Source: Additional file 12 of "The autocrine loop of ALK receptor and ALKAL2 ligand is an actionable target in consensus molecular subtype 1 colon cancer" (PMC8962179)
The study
The authors test whether the receptor tyrosine kinase ALK matters in molecular subtypes of human colorectal cancer, using cell lines, patient-derived organoids and mice, and the ALK inhibitors crizotinib and alectinib.

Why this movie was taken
It is one of six time-lapse files (Additional files 10 to 15) from the IncuCyte spheroid assay, most likely of LoVo cells (human colorectal cancer line, subtype CMS1) seeded over a layer of 0.6% agar so that they grow in suspension. Dye and any drug were added at seeding. Grey is bright field; green is a live-cell reporter, either Cytotox Green (cytotoxicity) or Caspase-3/7 Green (apoptosis). The caption does not say which reporter this file shows, nor whether the well is an untreated control or received crizotinib (doses tested: 50 to 1000 nM). Single panel, field 1.75 x 1.29 mm, scale bar 400 µm. The printed clock runs from 0 to 7 d 16 h, apparently about 4 h per frame (the text says every 6 h for 4 days).

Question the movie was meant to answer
How do the cell aggregates change in size and shape over time in this condition, and does the green signal change, when and where?

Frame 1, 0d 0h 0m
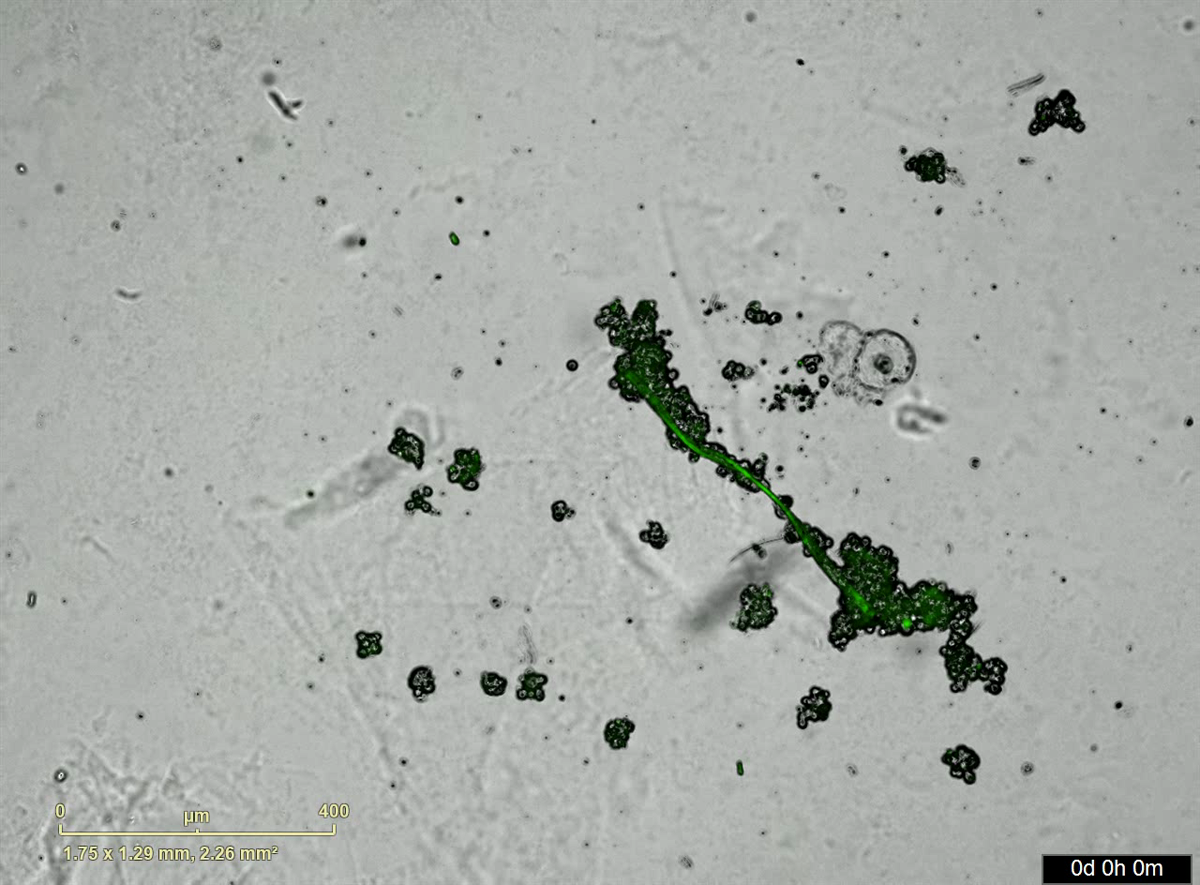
These are probably LoVo colorectal cancer cells, epithelial cells kept off the plastic by agar, so their main footholds are one another. In epithelial cancers generally, such cells join through cadherin contacts, tighten into spheroids and proliferate, while cells that lose survival signalling die. ALK, a receptor tyrosine kinase, can feed survival pathways such as PI3K-AKT; the assay asks whether these cells depend on it, though this well may be an untreated control. The reporter marks either DNA in cells with ruptured membranes (Cytotox) or cleavage by executioner caspases, so a rise would mean death by different routes.

At the start the cells already sit in small, loose clusters, with individual rounded cells still bulging from the edges, so adhesion has begun, or clumps survived seeding, but compaction has not. The largest group lies along a strand hundreds of micrometres long, swelling into a mass at each end. The strand is smooth, continuous and far longer than any cell, so it is probably an autofluorescent fibre that the cells adhered to, and its signal should not be counted as death. The clusters carry only a dim, diffuse signal, perhaps background, plus a bright spot or two in the lower mass that could be dying cells.

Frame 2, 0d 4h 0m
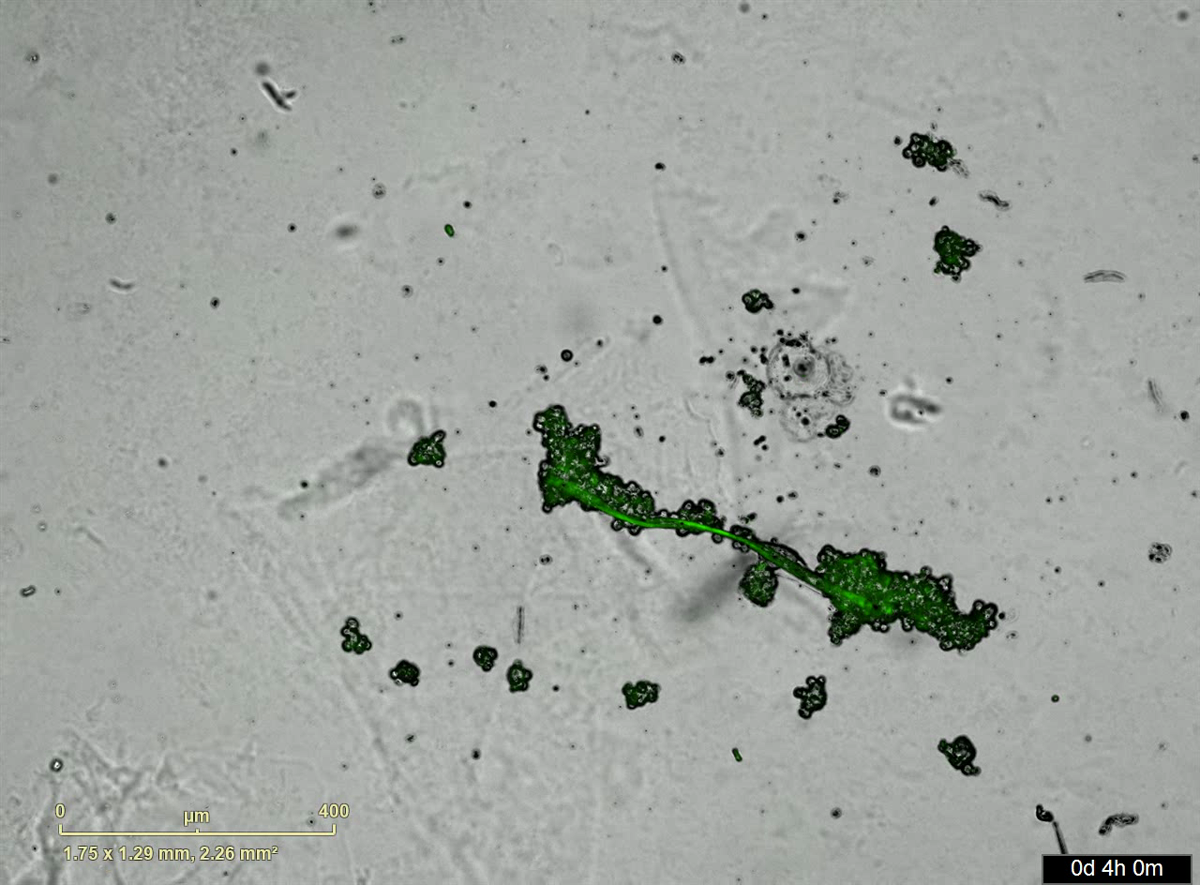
The cells are gathering by collision and sticking, which the non-adhesive agar allows because clusters can drift freely. The strand has swung and flexed as one piece with its cells still attached, so cell-to-fibre and cell-to-cell bonds already withstand movement. Medium currents or handling probably drove the swing, since these rounded cells show no sign of crawling.

The chain of clusters beside the lower mass has joined it in a broad, continuous arm, and a formerly separate cluster now lies against the strand. Two small clusters are missing from the path the strand crossed and may have been picked up. Four hours is too short for division to explain much of this enlargement. Single cells still bulge from the edges, so compaction remains weak.

Diffuse signal is slightly stronger across the masses, without a clear increase in discrete bright cells. That could be early reporter activation, but thicker tissue or background fluorescence would look similar, so it is not yet evidence of a death response.

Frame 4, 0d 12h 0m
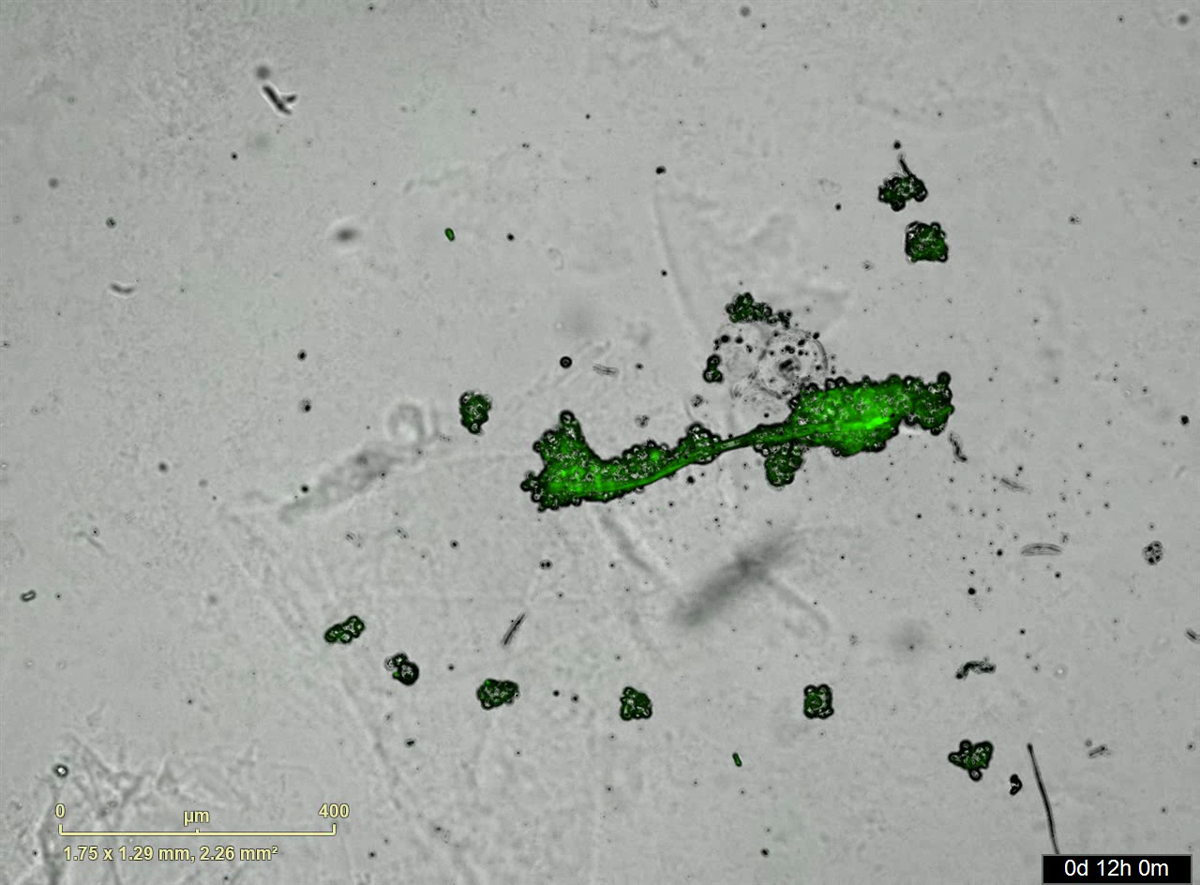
The cells are pulling their contacts tighter, and the loose aggregates are starting to compact. The arm that joined the larger mass first bent, then shortened and thickened against it, and the two neighbouring small clusters met and became one knot. Such rounding in epithelial aggregates usually comes from cadherin adhesion plus actomyosin tension, which reduces exposed surface; in other cell lines, blocking E-cadherin prevents spheroid formation (PMC6361217). It is partial here: single cells still bulge from every edge. The fibre swung again, mostly in the last four hours, probably passively, so part of the arm's apparent shortening could be a change in tilt.

The reporter signal has risen steadily across both large masses, by roughly half or more in eight hours, about as much before the swing as during it, so tilt is not the main cause. Small clusters brightened a little as well. A smooth rise shared by most of the tissue could be early reporter activation in many cells or dye building up as background, and thicker tissue stacks more of either; the brightest streak still follows the fibre. Loss of membrane integrity or caspase activation is therefore plausible but not established, and drug action cannot be inferred.

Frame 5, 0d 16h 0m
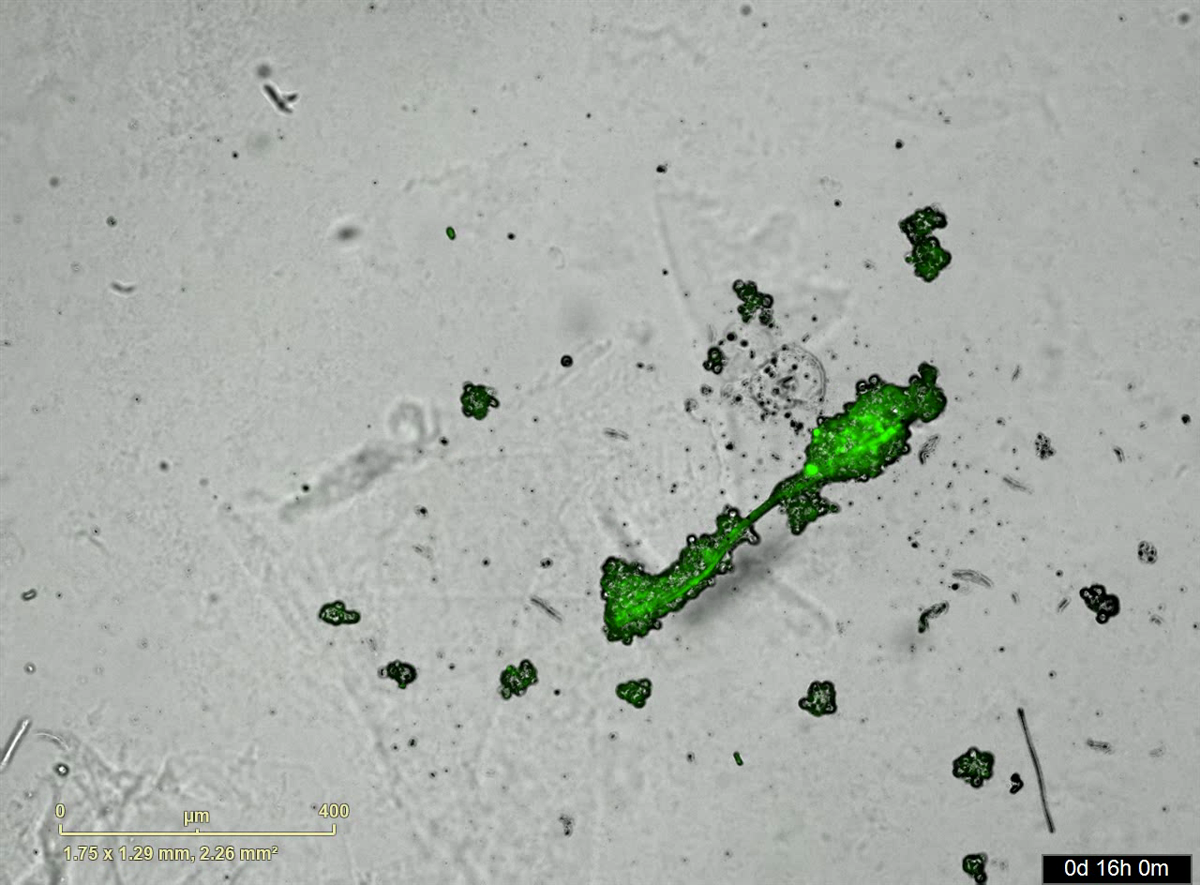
A few individual cells have probably begun to die, and this is the first discrete evidence of it. Two compact, strongly labelled spots, each about the size of a cell, have appeared on the margin of the brighter mass, one beside the neck where it tapers onto the fibre. The smaller lies clear of the fibre, so neither autofluorescence nor thick tissue explains it well. Either dye could label such cells, through ruptured membranes or caspase activity, and scattered loss also happens in untreated spheroids. Patchy signal inside the mass has risen modestly, while most small clusters stay dim, so death is not widespread.

The surviving cells keep consolidating. The brighter mass is shorter and plumper, and the side arm of the dimmer mass at the other end of the fibre has drawn into a blunt end, consistent with continuing contractile compaction, although the fibre has swung again and tilt may contribute. Two neighbouring small clusters have come into contact but remain distinguishable, showing that adhesion precedes rounding into one body.

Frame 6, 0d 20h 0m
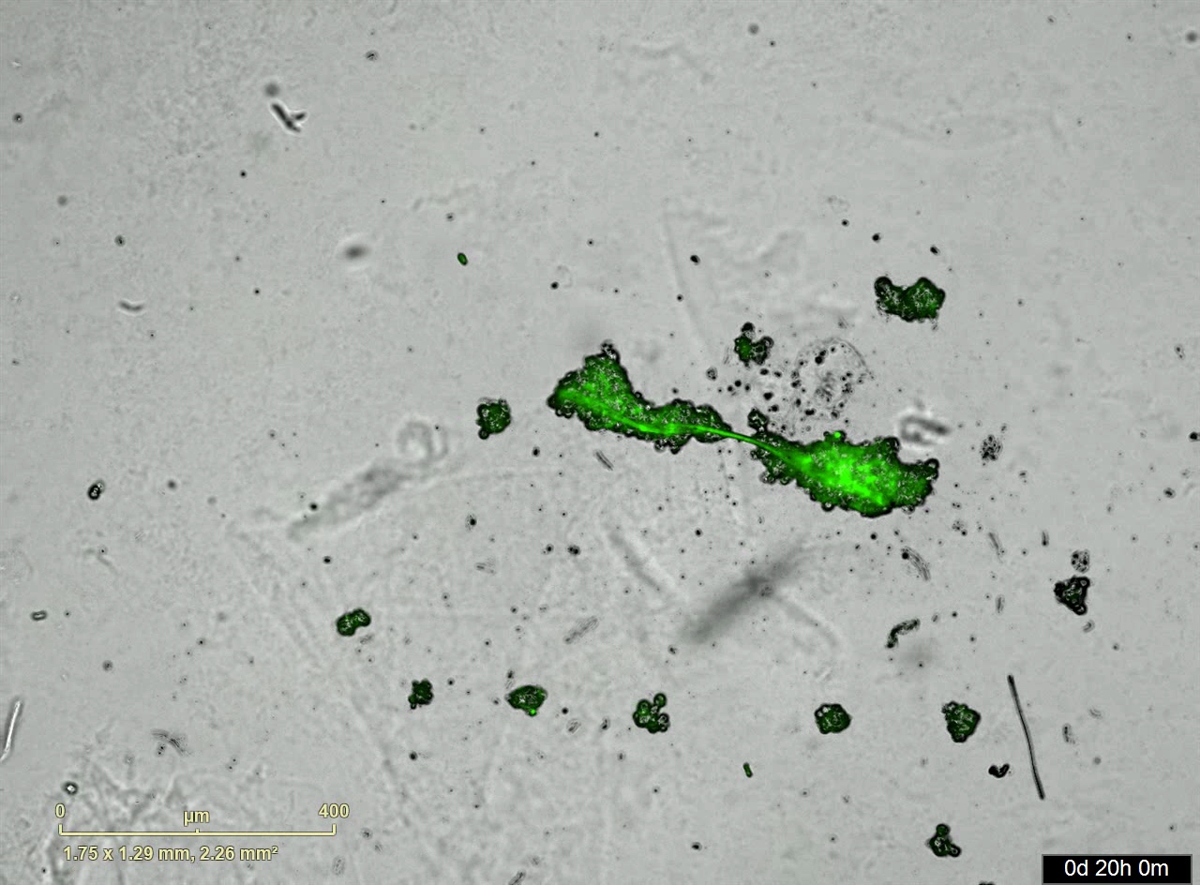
The surviving cells keep drawing their contacts together. The side cluster hanging by the neck of the brighter mass now lies against that mass's base, and the pair of small clusters that were only touching now form one broad two-lobed body. One neighbouring cluster is rounder, but another still has loosely attached cells, so compaction is uneven. The whole fibre has swung far round with its cells aboard, almost certainly passively, so some of the changed outline is simply a new viewing angle.

Death still looks local. The smaller labelled cell remains on the margin of the brighter mass, while the larger one at the neck is no longer distinct; it may have been shed, covered by neighbours or turned out of view. A similar spot has appeared on the edge of one small cluster away from the fibre, strengthening the case for scattered cell death. Bright patches inside the main mass are broader, plausibly more dying cells, though thickness and the fibre still confuse that signal.

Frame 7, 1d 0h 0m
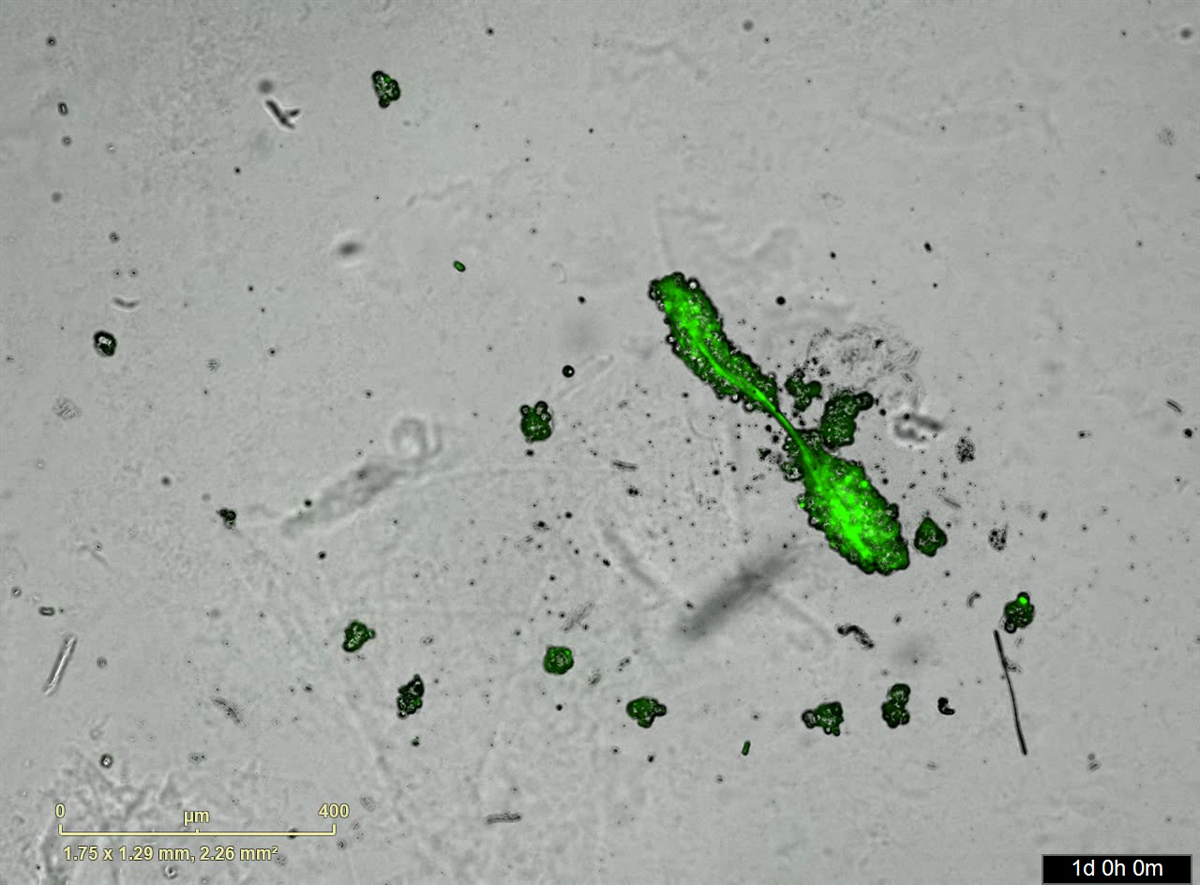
The cells on the fibre are settling into two compact sleeves. The dimmer mass has lost its broad side lobe and become a slim, even cylinder, while the brighter one has drawn in its ragged end to form a spindle. Junctional tension is probably shortening the free surface, with the fibre holding each mass elongated, although the fibre has swung again and may have rolled, hiding lobes. Rounded cells still stud the edges. A curved, two-lobed cluster, probably the earlier pair, has drifted beside the neck without clearly fusing, so further growth by capture is possible.

Reporter signal has risen most in the dimmer mass, with patches now lying off the fibre, which makes dying cells inside it more plausible, though thicker tissue in this view could contribute. One small cluster carries a new, discrete cell-sized spot, probably another dying cell. Most small clusters remain dim, so death is still scattered and gives no clue to treatment.

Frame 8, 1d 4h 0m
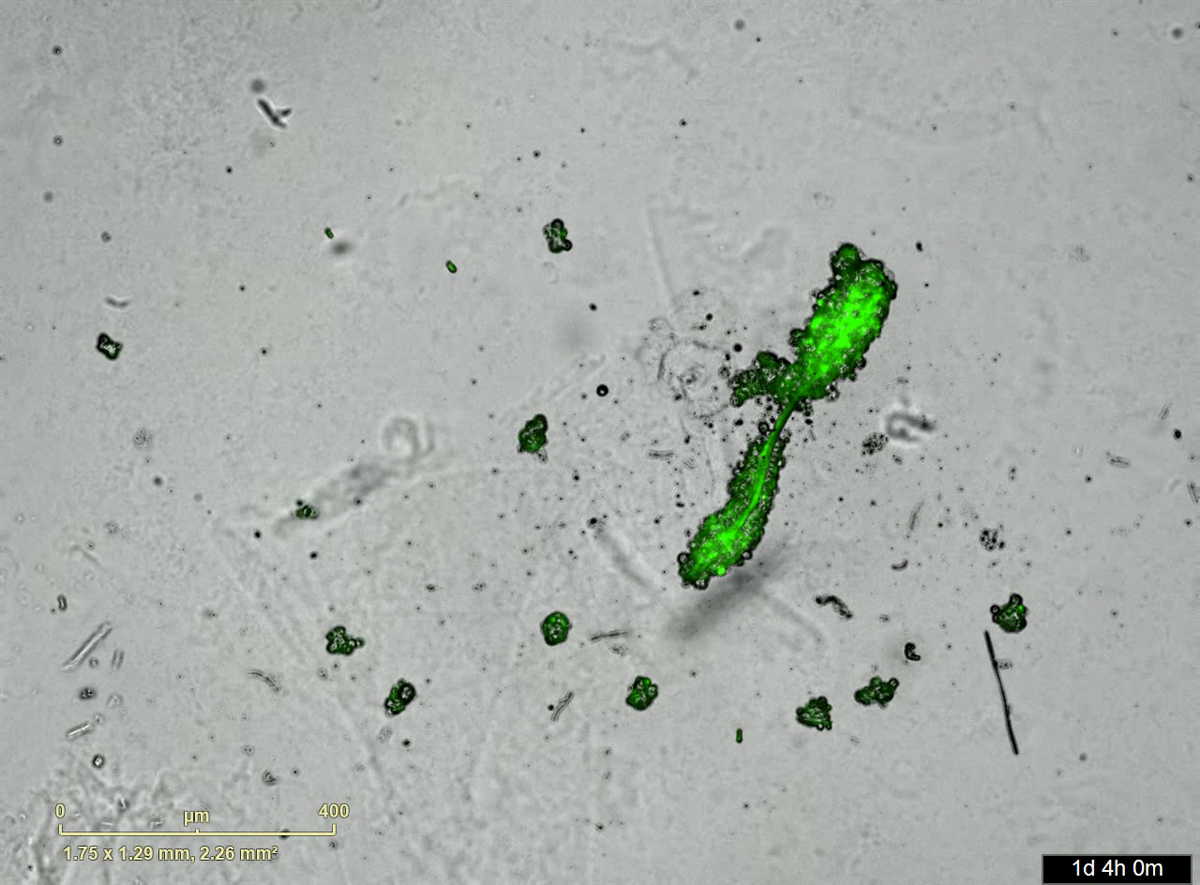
The brighter mass is growing by capture: the curved cluster and its smaller companion that floated beside the neck are gone from their old places, and a lobed side arm of similar size now joins the mass at its base. The small cluster near its far end is also missing, and a knob on that end is probably it. The fibre has swung through a wide arc, sweeping its cells into these neighbours. New cadherin contacts probably hold them, but the arm is still lumpy, so adhesion has again come before compaction. Growth this abrupt owes little to division.

Reporter signal fills more of the brighter mass, perhaps from more dying cells, though the new viewing angle confounds this. The dimmer mass has a compact, cell-sized spot on its margin, clear of the fibre, probably one dying cell. The spot on the small cluster noted at 1d 0h is no longer distinct, so that cell was shed or turned from view. Free clusters remain mostly dim, so death is still scattered.

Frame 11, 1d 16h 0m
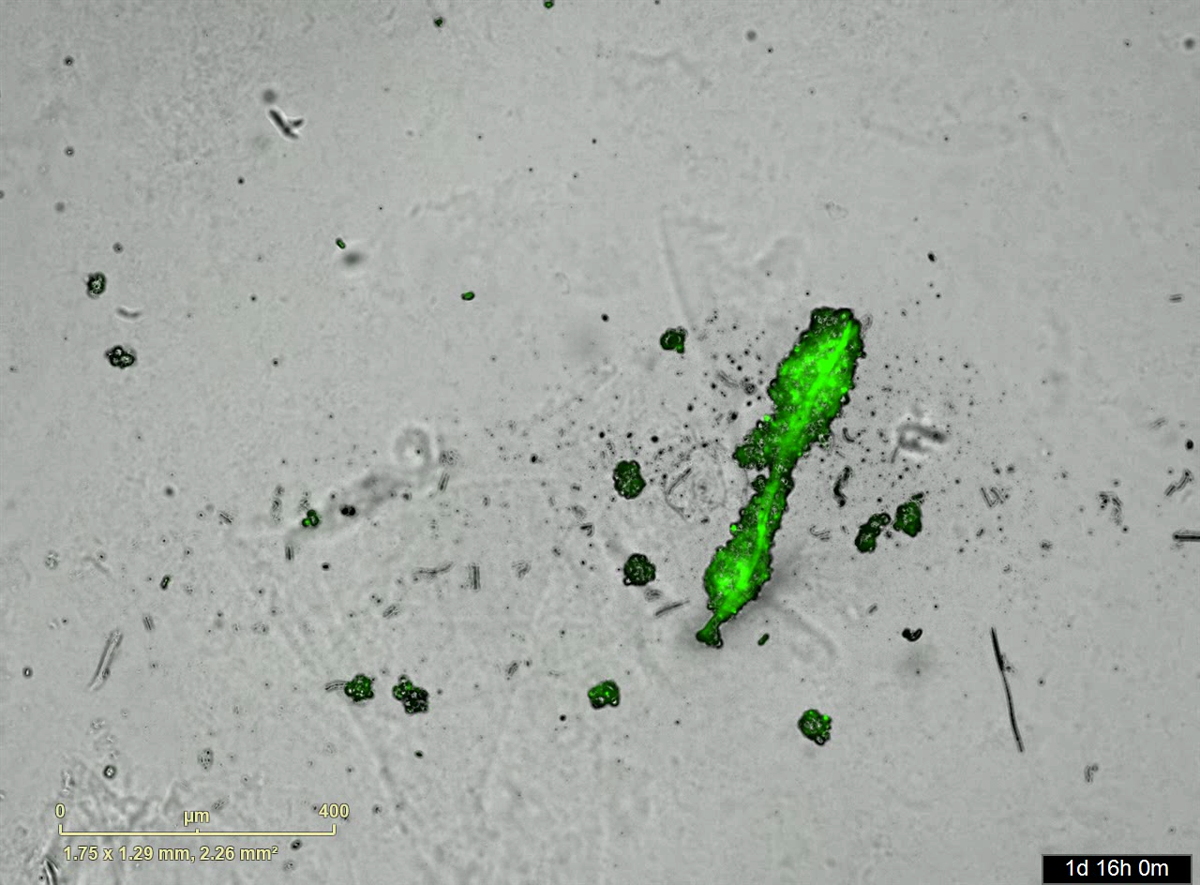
The cells are absorbing the captured cluster: the lumpy side arm drew in over successive hours and is now a short shoulder at the base of the brighter mass, whose far-end knob has also smoothed away. The fibre turned only slightly this time, so contraction explains this better than a new view, although rolling remains possible.

The other mass has lost its even cylinder shape. Cells have gathered into a bulb, leaving a thin stalk and small terminal bud, while the bare fibre at the neck is now mostly covered. Surface-reducing tension probably beads the sleeve, with cells slipping or spreading along the fibre, though division could contribute to covering the neck. Two free clusters have drifted almost together without fusing.

Reporter patches have broadened in the bulb, and cell-sized spots dot its margin, supporting some cell death, but thickening also raises signal there. Spots on free clusters remain few and shifting, so death still looks scattered.

